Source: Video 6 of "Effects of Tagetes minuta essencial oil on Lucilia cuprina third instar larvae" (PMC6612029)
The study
The authors test the essential oil of the marigold Tagetes minuta as a candidate biopesticide against third instar larvae (L3) of the Australian blowfly Lucilia cuprina. Groups of 20 L3 were put in glass vials on filter paper (12.56 cm²) impregnated with 0.2 mL of oil solution in acetone (0.19 to 6.36 µL/cm²) and examined at 6, 24 and 48 h. Controls received acetone only.

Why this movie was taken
It is one of a set comparing control and treated larvae at these times. This one shows the group treated with 1.59 µL/cm² (10%) oil, after 48 h of exposure. It is a single colour view through a stereomicroscope: the larvae lie in the bright circular field, and the black surround is outside it. There is no fluorescent marker; colours are those of the specimens. No scale bar or clock is shown; frame interval and real duration are not stated.

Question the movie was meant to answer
What are the movement, body colour and cuticle (outer body covering) of the larvae like at this time of exposure?

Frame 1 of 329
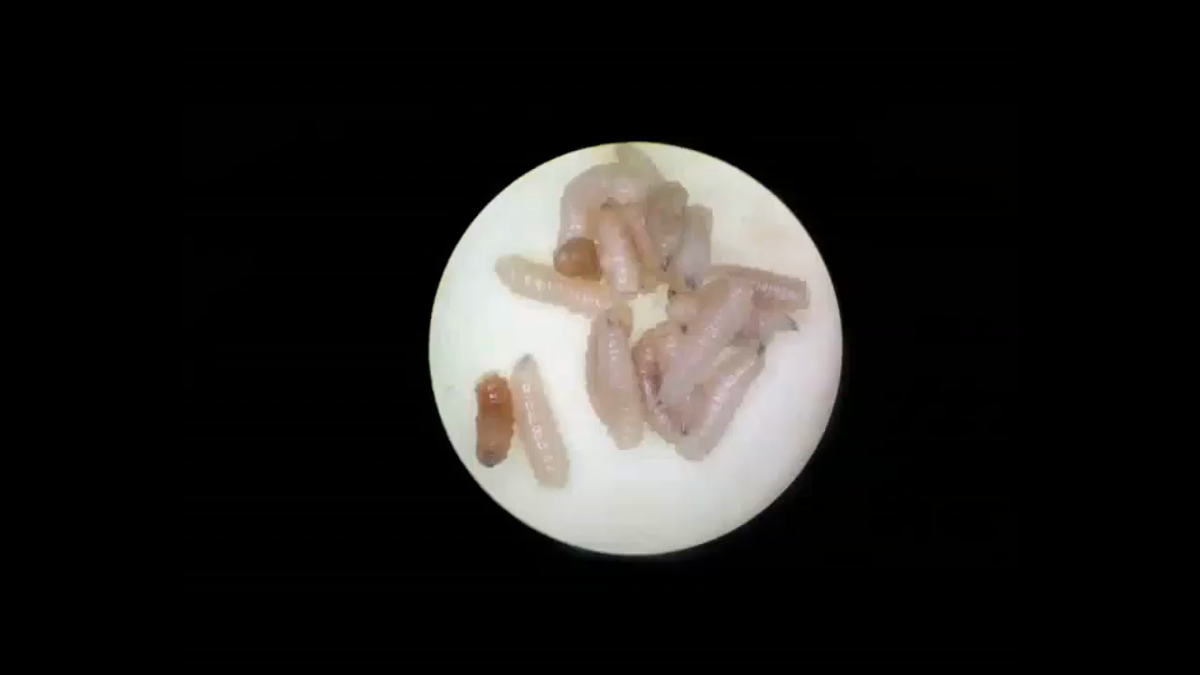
These are third instar blowfly maggots, each a soft, fluid-filled tube whose segmental body-wall muscles squeeze against pressurised haemolymph. Normally, waves of contraction travel along the body while the mouthhooks at the narrow head end grip the substrate. The flexible cuticle makes this possible, and it stays pale until pupariation, when ecdysone makes the larva shorten and its cuticle tans and hardens into a puparium. The experiment asks whether 48 h on oil-treated paper has disturbed movement, colour or cuticle. Tagetes oil is rich in volatile terpenoids, which could enter through cuticle or spiracles and probably act on nerve and muscle.

Most larvae here are pale and translucent, with plump, segmented bodies, so widespread darkening or collapse has not occurred. They are not quite normal in tone, however: crawling larvae in other recordings of this set are a more opaque cream, and these look pinkish or greyish by comparison. That could mean a changed fat body or body fluid, though illumination may contribute. Dark points at many body ends are probably mouthhooks or spiracles. Two individuals differ more: one lying apart is short, blunt and strongly tanned, and another in the cluster shows a similarly tanned rounded end. Pupariation could shorten and tan a larva, but so could toxic contraction with phenoloxidase-driven darkening. One clustered larva also carries a dark reddish patch, perhaps gut contents or local tissue damage. A single frame cannot show whether the heaped larvae are active, paralysed or dead.

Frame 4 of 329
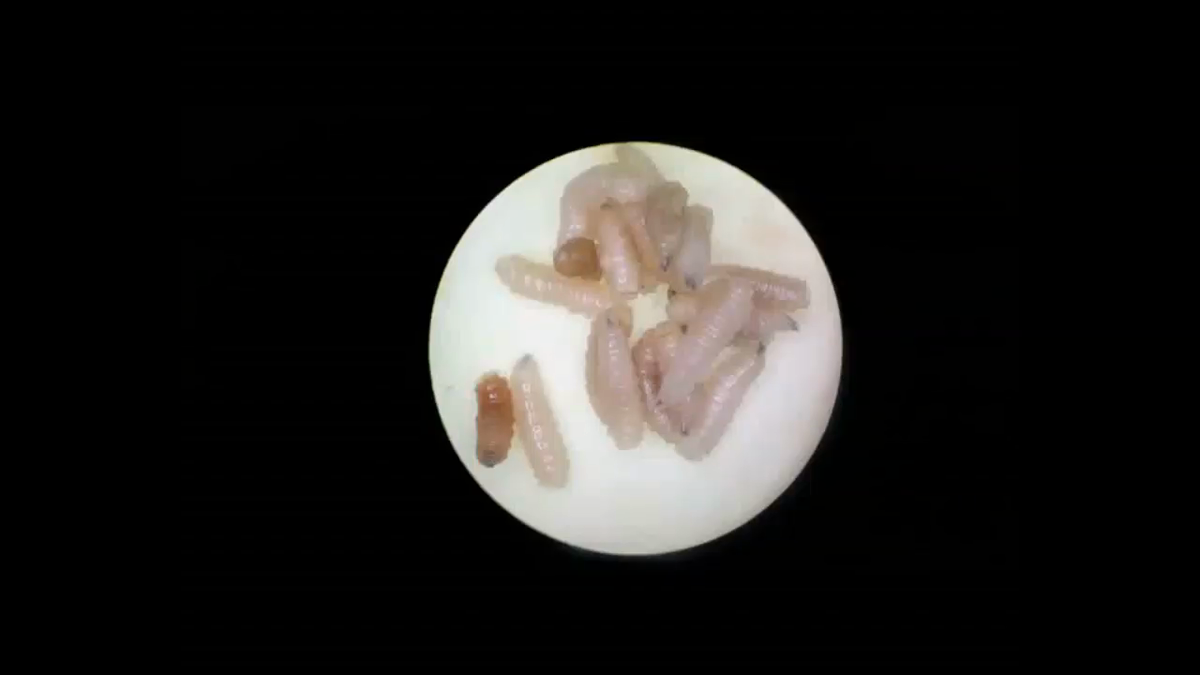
The larvae hold their positions and shapes over these few frames: no peristaltic wave runs along a body, no head end probes or retracts, and neither the pale nor the tanned animals change colour. The pale larvae keep rounded, segmented outlines, so their body walls still enclose enough haemolymph to hold their form. That fits larvae at rest, paralysed or recently dead, because a maggot can stay plump for a while after its muscles stop.

The interval is probably only a fraction of a second, shorter than a typical crawling stroke in fly larvae, so this stillness is not yet evidence that the oil has blocked nerve or muscle. The tanned pair would be expected to stay still either way: a hardened puparium cannot crawl, and neither can a larva killed in contraction. The more telling test is whether the pale, soft-bodied larvae move over a longer stretch.

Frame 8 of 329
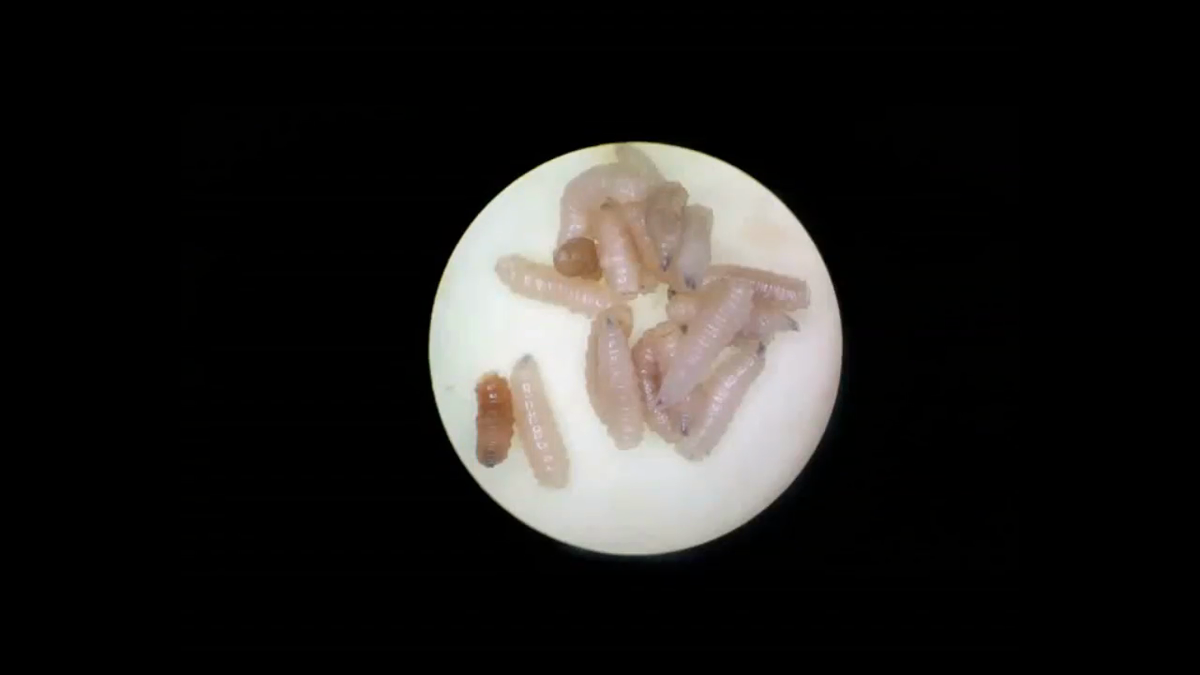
No larva moves over this interval: the pale animals' heads, tails and segment borders stay in place, including those of the larva lying free beside the tanned one, which has no neighbours piled on it to hold it down. Its body-wall muscles are not producing a visible wave, but the span is still too brief to tell rest from paralysis or death.

The image is crisper here, so the apparent gain in cuticle detail is not a biological change, but it does help with the isolated tanned animal. Its outline keeps notched segmental folds, and one half is more deeply tanned than the other. A finished puparium in another recording of this set is a smooth-walled barrel, richly tanned along its whole length, so the notched, uneven animal here favours disturbed or incomplete pupariation, or darkening of a contracted, damaged larva. An early normal puparium remains possible. The rounded end in the cluster is still too soft in the image to compare with it.

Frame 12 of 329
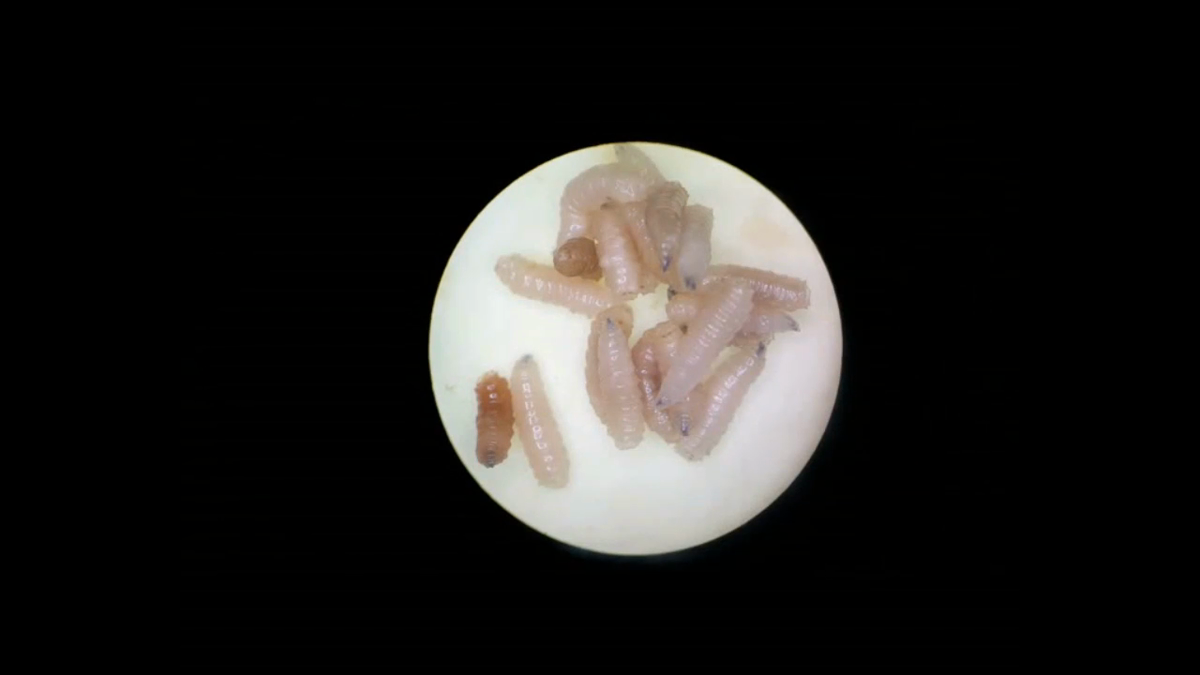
No larva produces a crawling wave or head sweep in this short interval. The tapered heads in the pile keep their positions, and the dark structures at their tips, probably the mouthhooks and the sclerotised feeding skeleton behind them, do not move in and out. The clearer image shows these structures through cuticle that is still transparent. Several pale larvae hold the head end extended, whereas pupariating fruit fly larvae draw in their front segments [PMC8184853] as their cuticle sets, so these animals show no sign of having started that step. Whether their muscles are resting or disabled remains open.

The tanned animal in the cluster shows ring-like folds around its exposed end. It therefore resembles the isolated tanned animal, and the two could share a cause. Retained folds alone do not separate an early puparium from a contracted, darkened larva.

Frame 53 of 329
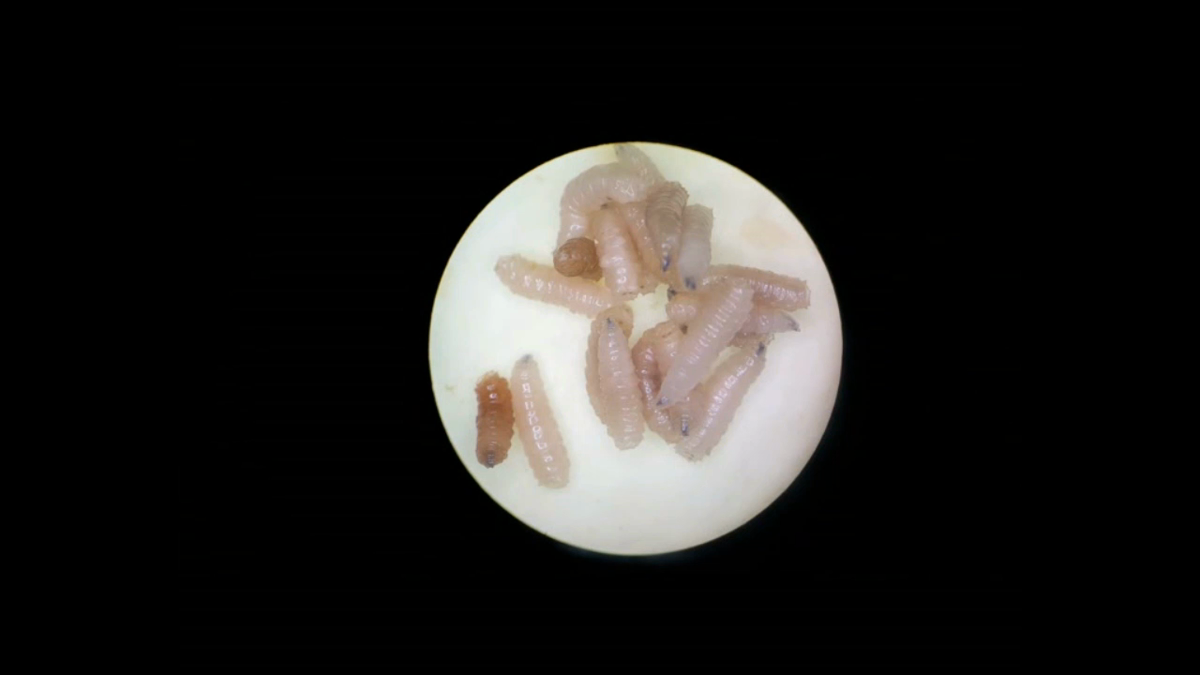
The whole group stays motionless over a stretch about ten times longer than the earlier intervals: no body wall contracts, no head end retracts or sweeps, and the mouthhook tips in the pile keep their places. Crawling larvae in other recordings of this set stretch, bend and swing their heads within 30 frames, so if the rates match, this stretch is long enough for active larvae to show themselves. At ordinary video rates it would be one to two seconds. No larva is even nudged by a neighbour, so hidden animals are probably not pushing beneath the pile either.

Blowfly maggots generally crawl away from bright light, so shared stillness under this illumination now leans toward paralysis or death rather than rest. Terpenoids disrupting nerve or muscle signalling could produce it, but these frames cannot show the mechanism, or whether a heart still beats inside. The pale cuticles remain plump, and the tanned pair does not darken further; tanning normally takes far longer than this.

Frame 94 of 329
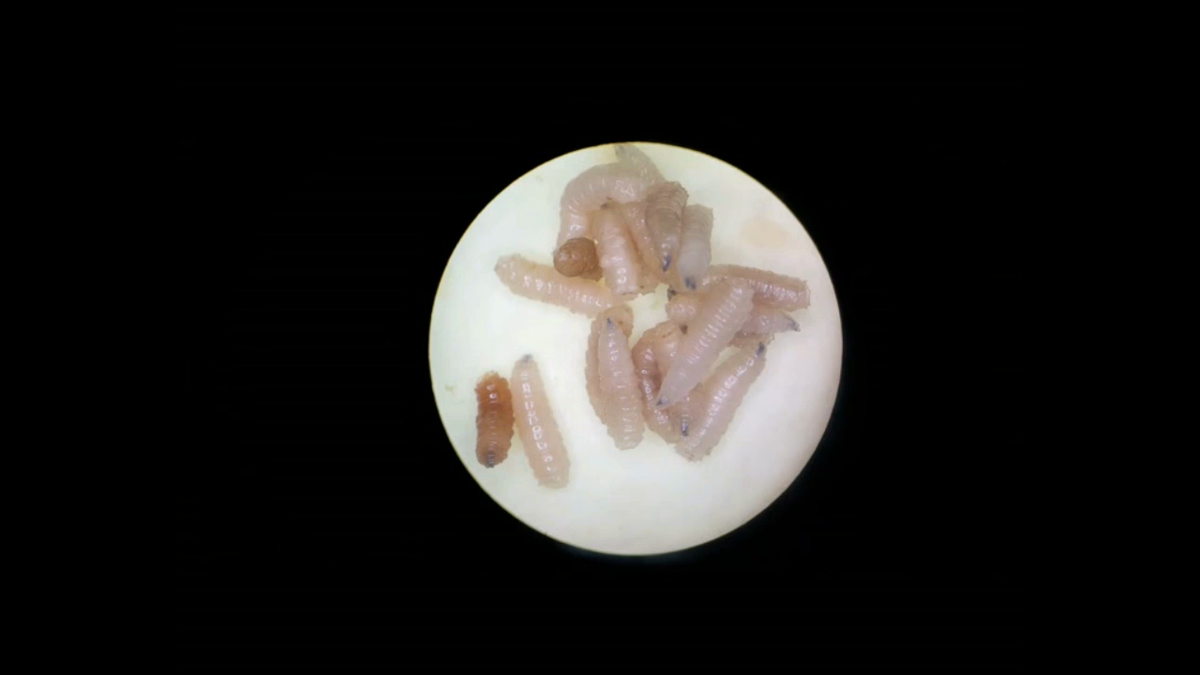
The larvae remain inert for a second stretch about as long as the last. No contraction wave crosses a body wall, no mouthhook tip shifts, and even the larvae at the edge of the pile, with open paper ahead of their heads, neither probe nor crawl. This strengthens the case for paralysis or death over a pause between strokes, though deep quiescence is not excluded without a touch test.

Posture offers a hint about the muscles. Most pale larvae lie extended with their heads out, and one stays bent in an arc, with no tremor visible. That looks more like muscles that have stopped driving movement than continuing convulsions, although an earlier convulsive phase could have ended before filming. The short tanned animal may have contracted before its cuticle darkened. Cuticle colour and body fullness do not change.

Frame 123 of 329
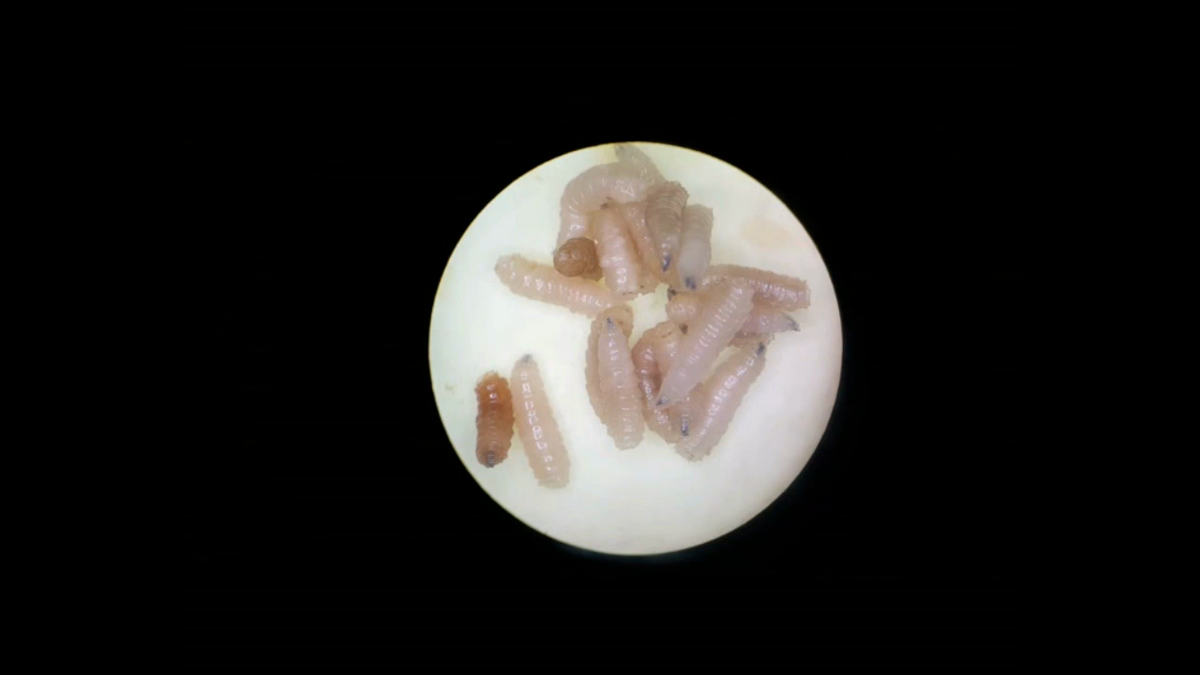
The larvae remain inert, with no contraction wave, head sweep or mouthhook stroke in any visible animal, including those lying on top of the pile and free to move. This further supports paralysis or death, but it cannot separate the two: a paralysed maggot could still have a beating heart that this view does not resolve.

The pale larvae are less uniform than my earlier notes implied. Two neighbours in the pile are greyer than the rest, and one has closely spaced folds across its broad end while the other is milky toward its dark-tipped end. The folds could come from local muscle contraction or lost internal pressure, and the milky region may be fat body showing through the cuticle or tissue beginning to deteriorate. Neither animal changes over the interval, so these are standing conditions whose cause the movie cannot settle. The tanned pair also keeps its colour and shape.

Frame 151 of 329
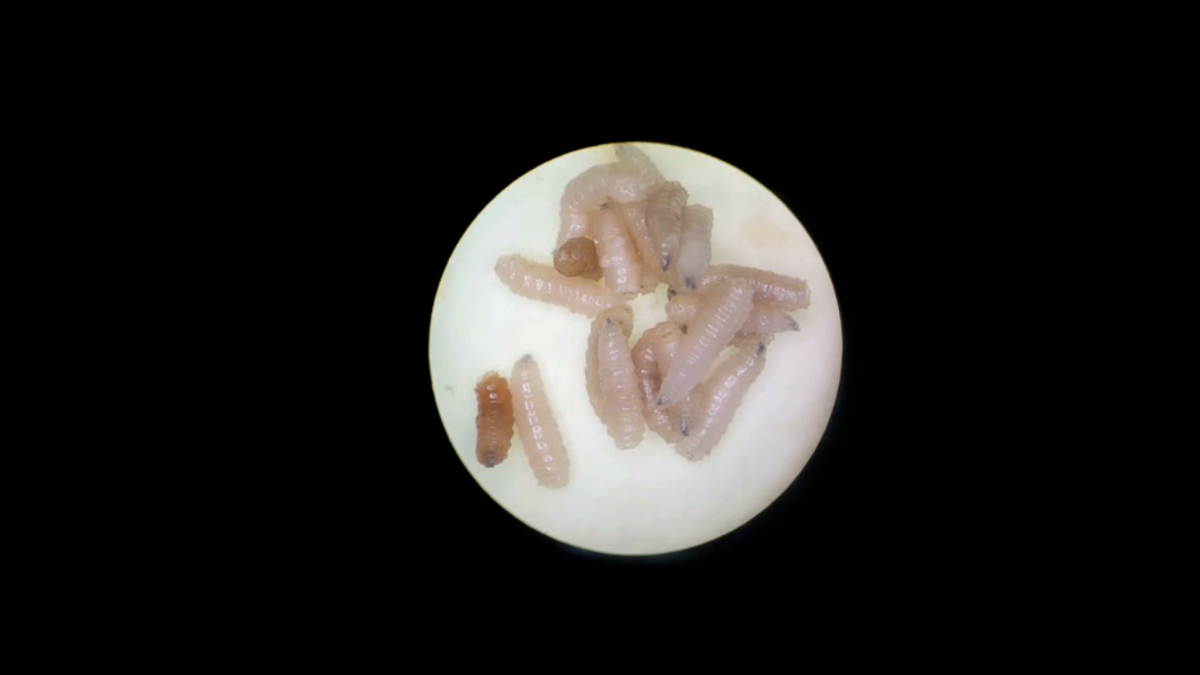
The larvae remain inert: no body wall contracts, and the exposed head tips in the pile neither probe nor withdraw. By now the stillness spans about 150 frames, perhaps five or six seconds at ordinary video rates, enough for several crawling strokes in an active maggot. It makes a chance pause shared by every visible animal less likely, and still favours paralysis or death.

The larva with the dark reddish patch adds a small clue. If that patch is gut content, contracting gut muscle might shift or reshape it, yet it keeps its place and outline. This is compatible with quiet gut muscle as well as quiet body-wall muscle, but gut movements can be slow, and a fixed patch of damaged tissue would look the same. The greyish pair, the plump pale larvae and the tanned pair show no progressive change in colour or cuticle.

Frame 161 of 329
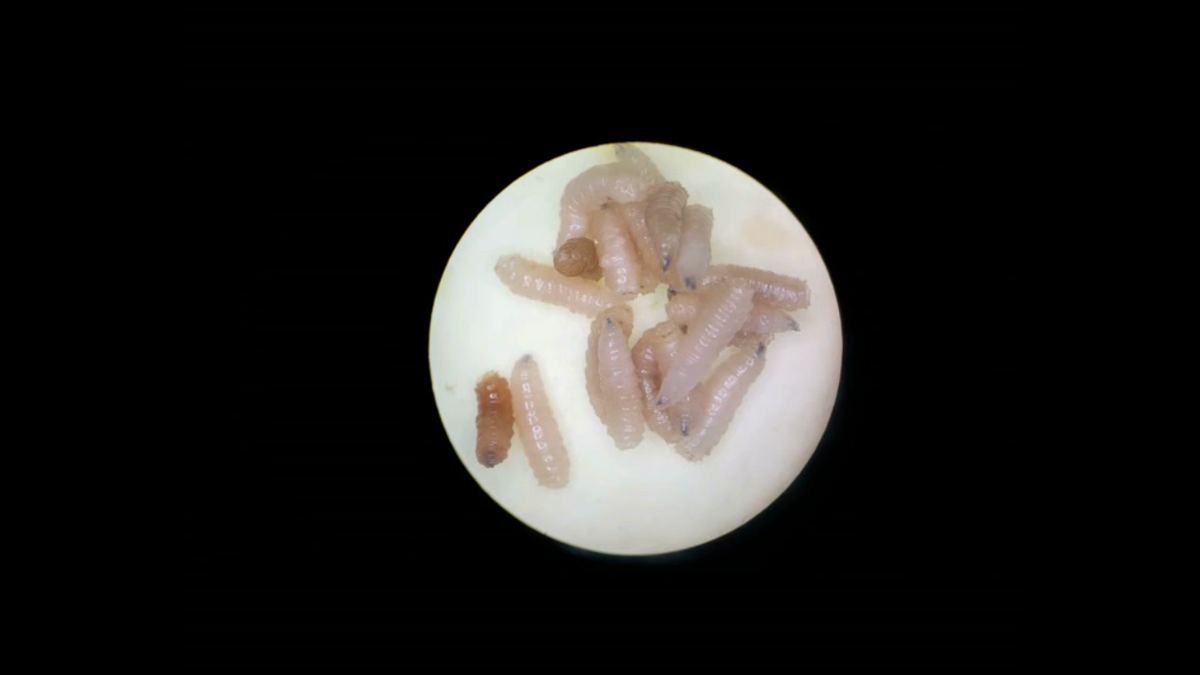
The larvae remain inert through this short interval: no visible animal contracts a segment, lifts a head or works its mouthhooks, and cuticle colour and body fullness hold steady. At ordinary video rates this is a fraction of a second, too little to add much to the case for paralysis or death, but closely spaced views also show no brief twitch that starts and relaxes back to the same posture.

That argues against visible, rapid twitching now, as might be expected if the oil were still driving motor nerves to fire in bursts. A steady contraction would also look still, so my earlier hint that the muscles had simply stopped working was only part of the picture. The extended pale bodies make strong whole-body shortening unlikely, but weaker tonic contraction, flaccid paralysis and death all remain possible.

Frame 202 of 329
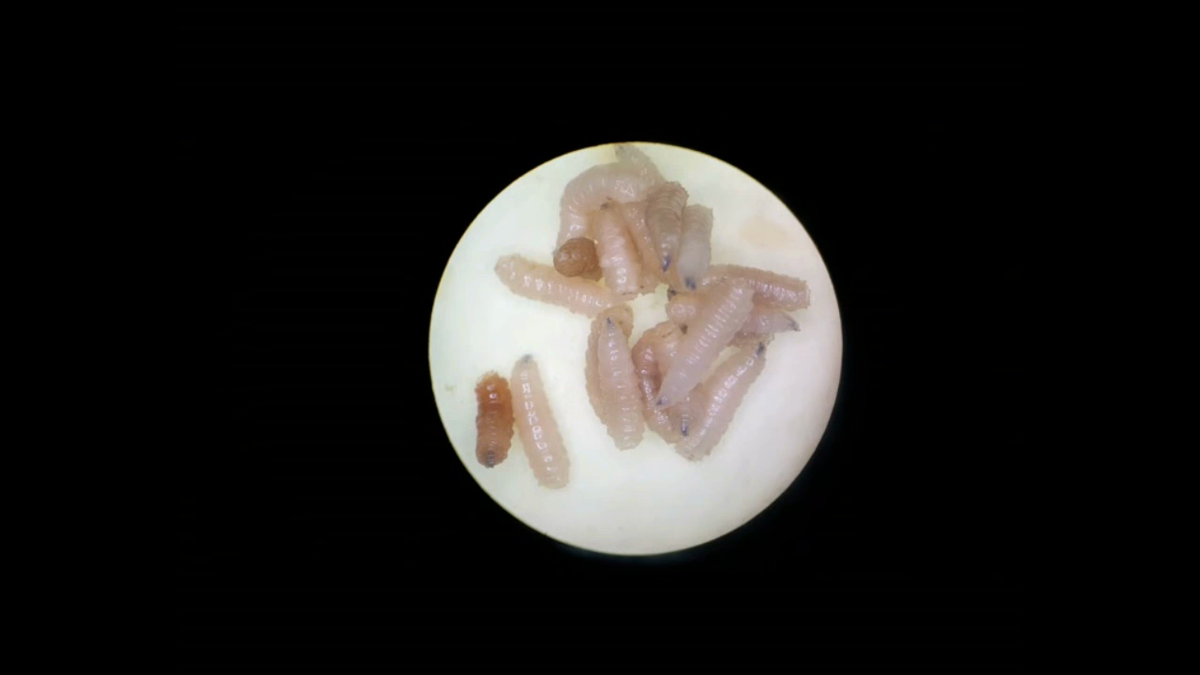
The larvae remain inert through another stretch of about 40 frames, with no segment shortening, head withdrawal or mouthhook stroke. Even where bodies cross in the pile, contact points and overlaps hold, so no larva is shifting its weight against another. The case for paralysis or death lengthens without changing, and these two outcomes remain inseparable here.

The isolated tanned animal offers a standing clue: a dark structure still shows at its less tanned end, resembling the feeding skeleton in the pale larvae's heads, though posterior spiracles are possible. If it is the feeding skeleton, the deeper tanning lies toward the tail, and the head is the paler part. Another recording of this set shows a comparable pattern in a larva that still crawls, with a browned rear and a pale, moving head. Uneven darkening of a damaged larva therefore fits at least as well as an early, incomplete puparium. Its colour does not advance, as expected over so short a time.

